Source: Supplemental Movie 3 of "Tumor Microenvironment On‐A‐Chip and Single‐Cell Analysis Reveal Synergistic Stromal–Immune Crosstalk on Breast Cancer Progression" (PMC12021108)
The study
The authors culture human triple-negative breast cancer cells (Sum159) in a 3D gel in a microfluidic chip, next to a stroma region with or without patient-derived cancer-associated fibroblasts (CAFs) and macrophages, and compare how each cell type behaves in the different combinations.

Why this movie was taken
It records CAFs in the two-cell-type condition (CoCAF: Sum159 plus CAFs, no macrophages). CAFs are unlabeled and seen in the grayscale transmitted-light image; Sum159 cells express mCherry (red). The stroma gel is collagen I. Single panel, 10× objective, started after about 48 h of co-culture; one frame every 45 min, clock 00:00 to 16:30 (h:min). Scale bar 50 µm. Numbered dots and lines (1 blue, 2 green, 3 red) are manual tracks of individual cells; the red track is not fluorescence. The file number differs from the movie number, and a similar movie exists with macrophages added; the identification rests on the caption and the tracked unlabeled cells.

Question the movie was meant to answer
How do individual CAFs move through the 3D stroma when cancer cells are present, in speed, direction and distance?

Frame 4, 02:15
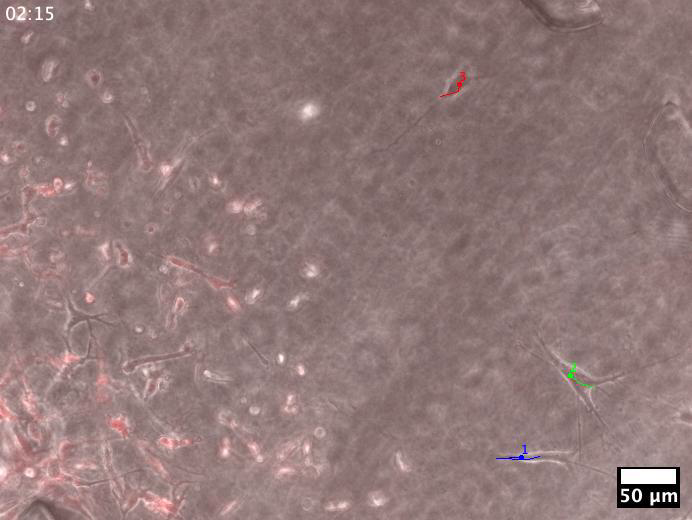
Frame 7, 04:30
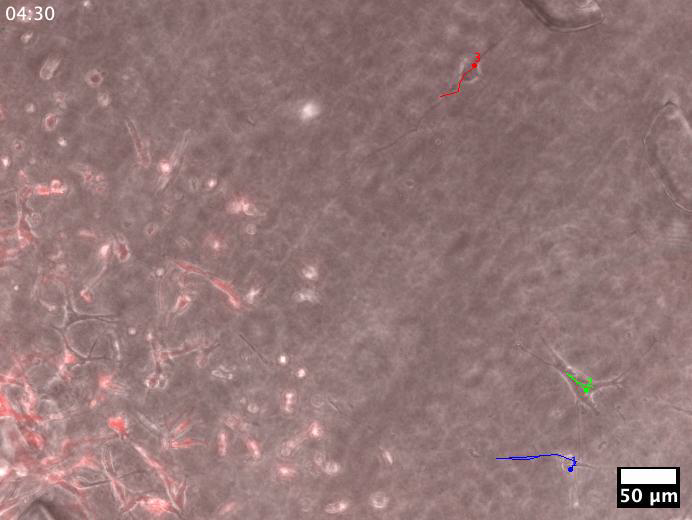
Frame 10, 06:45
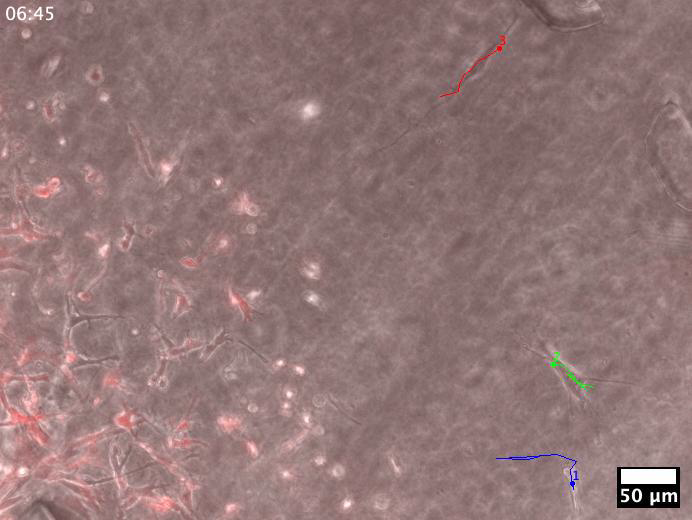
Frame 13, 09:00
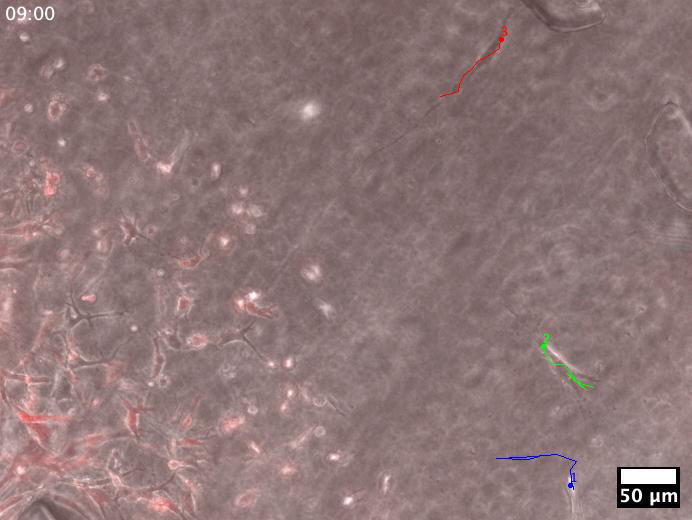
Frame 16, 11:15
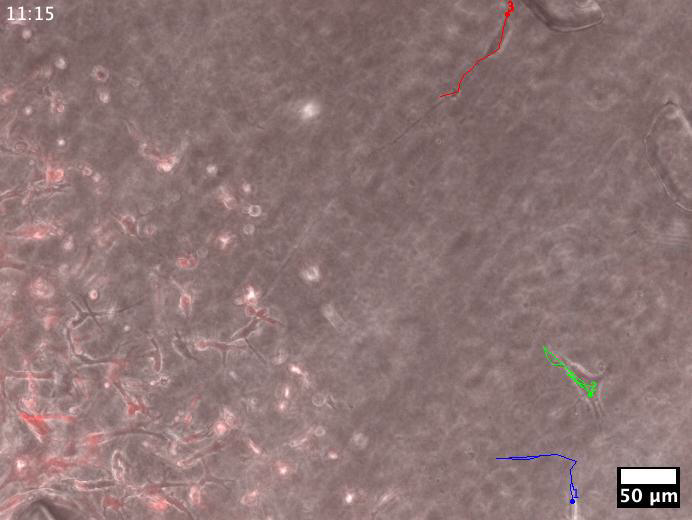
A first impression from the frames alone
A migrating CAF leaves a long strand with a round remnant that stays in the collagen for hours. Seen: CAF 3's body moves away from its tail. The link thins until it cannot be followed by about 09:00. A strand with a round body at its inner end then stays fixed through 16:30 while the cell nearly leaves the field. Known: migrating cells leave retraction fibers, and vesicles of about 0.5-3 µm can form on them (PMC9786993). Inference: this remnant looks larger, so it may be a torn-off piece of rear cytoplasm, with the strand being membrane, aligned collagen or both. Such a trail could carry CAF material or guide later cells. That would make it a lasting product of stromal migration, not just failed rear release.

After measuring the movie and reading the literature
Crawling fibroblast seems to shed a tail piece
In one recording, one tumor-associated fibroblast crawling through collagen appeared to leave behind a rounded piece of its tail, about 9 micrometres wide, beside a strand about 80 micrometres long, and both were still visible at the end, about five hours after the link to the cell could no longer be seen.

A fibroblast that moves must let go at the back. In this recording one of three tracked CAFs, CAF 3, appears to do so incompletely. What would settle it, membrane and nuclear labels, collagen imaging and a fast z-stack, does not exist, so this rests on one event seen in one focal plane every 45 min.

CAF 3 starts as a spindle with a long tail toward the tumor. As the body advances, a strand stays where the tail was, traced over 83 µm. Its contrast exceeds the 99th percentile of displaced control lines in all 23 frames, but not the control maximum in six.

The remnant needed a detour: the authors' red track is drawn over it. Movie 2 is the same recording with other cells tracked, giving a clear view but no second example. A dark bead forms on the cell's rear at 03:00-04:30. The neck joining it to the body weakens by 08:15 and is lost to measurement by about 11:15. The bead then becomes a bright-rimmed body, fitted at about 9 µm, and shifts roughly 8 µm toward the strand side. The first reader was right about strand, remnant and fading link; the remnant is not quite fixed.

Several measurements are less kind. A ring template does not separate the remnant from the strongest gel texture. Weak contrast remains beside the bead to the end, and the bead-strand connection is at background level. The mCherry test shows no clear signal but is weak. So the identity rests on watching the bead form in place.

The best reading is a torn-off piece of CAF tail, about 0.75 likely. Severing, membrane enclosure and recoil are inferred; cause, cargo and guidance are untested. The strand may be membrane, collagen or both: its far part has similar contrast from the first frame, and unattributed strands exist in the field. CAF 1 moves off without an obvious remnant, CAF 2 leaves no bead, and the Tri field, checked on selected frames, gives only a look-alike. This is a single case, not a rule for CAFs.

The source paper's Fig. 2 plots tracks, speed, invasion rate and directedness; the passages and figures examined mention no remnant. The nearest paper opened describes blebbisomes: bodies averaging 10 µm, left attached in one retraction, tethered, then severed, made by fibroblasts too, with similar bodies in 3D collagen. What is left as new is only the setting, one patient-derived CAF in 3D collagen beside a tumor, and its lasting strand.

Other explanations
1) A link persists out of focus or below resolution (about 0.2): single plane, gradual fading, and residual contrast 5-7 beside the bead. Against: mid-neck and cell-side contrast fall to control level while the remnant rounds and shifts.
2) Separate cell or debris (about 0.05): Tri shows that a round cell can sit at a strand end, and the mCherry test is too weak to exclude a dim cancer-cell fragment. Against: no round body is seen arriving; the bead forms on the tail.
3) Strand is collagen, aligned by or pre-dating the CAF, alone or with membrane (about 0.4, for the strand only, compatible with a torn fragment): distal contrast is 7.0 already in frame 1, and strands with no seen parent cell exist in the field.
4) Classic migrasome (about 0.05): about 9 µm fitted against 0.5-3 µm reported, and it forms on the cell's rear rather than on a thin fiber.
5) Drift or overlay artefact (under 0.03): drift about 2 px at most, and Movie 2 shows it without overlay.

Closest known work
PMC11906356 (opened by keyword), blebbisomes, the nearest: a single retraction event leaves part of the cell attached, joined by a membrane nanotube that is then severed; average 10 µm, up to 20 µm; formed by human colon and mouse embryonic fibroblasts, and blebbisome-like bodies by MV3 melanoma cells in 3D collagen. Same: size, sequence, left behind by a moving cell. Left as new: one patient-derived breast CAF, in 3D collagen beside tumor cells, with a lasting strand. Not shown here: blebbing, organelles, severing.
PMC9786993 (opened), migrasomes: 0.5-3 µm, on retraction fibers of about 50 nm. Same: trail left by migration. Differs: smaller, other mode of formation.
PMC6342997 (opened): cancer cells migrate along fibroblast protrusions in collagen; fibronectin-rich membrane fragments lie around spheroids, but cell-free fibronectin seemed a poor substrate. Formation of fragments not described in the passages read.
PMC6863396 (abstract only): rear retraction in 3D matrix through membrane tension.
PMC11081009 (abstract only): retraction fibers left behind the trailing edge.

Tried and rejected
Track-overlay artefact: rejected with Movie 2, the same recording without that track. Ring at (440,140) as the remnant: rejected, off the strand and present from frame 1. Migrasome: too large. Tri strand with a round body (Movie 6): rejected as a repeat, since the strand is there before the round cell settles. Strands near (260,350) and (350,410): no parent cell seen. Two small dark spots near (477,68) and (474,116) in the last frames: not interpreted. Trackers in checks gave wrong objects and were discarded. Template matching alone did not separate the remnant from gel texture. Searches for 3D fibroblast tail rupture gave no direct match; this is not proof of absence. No further test was run for this resubmission: the tool budget was used, and the decisive tests need labels and z-stacks that the movie lacks.

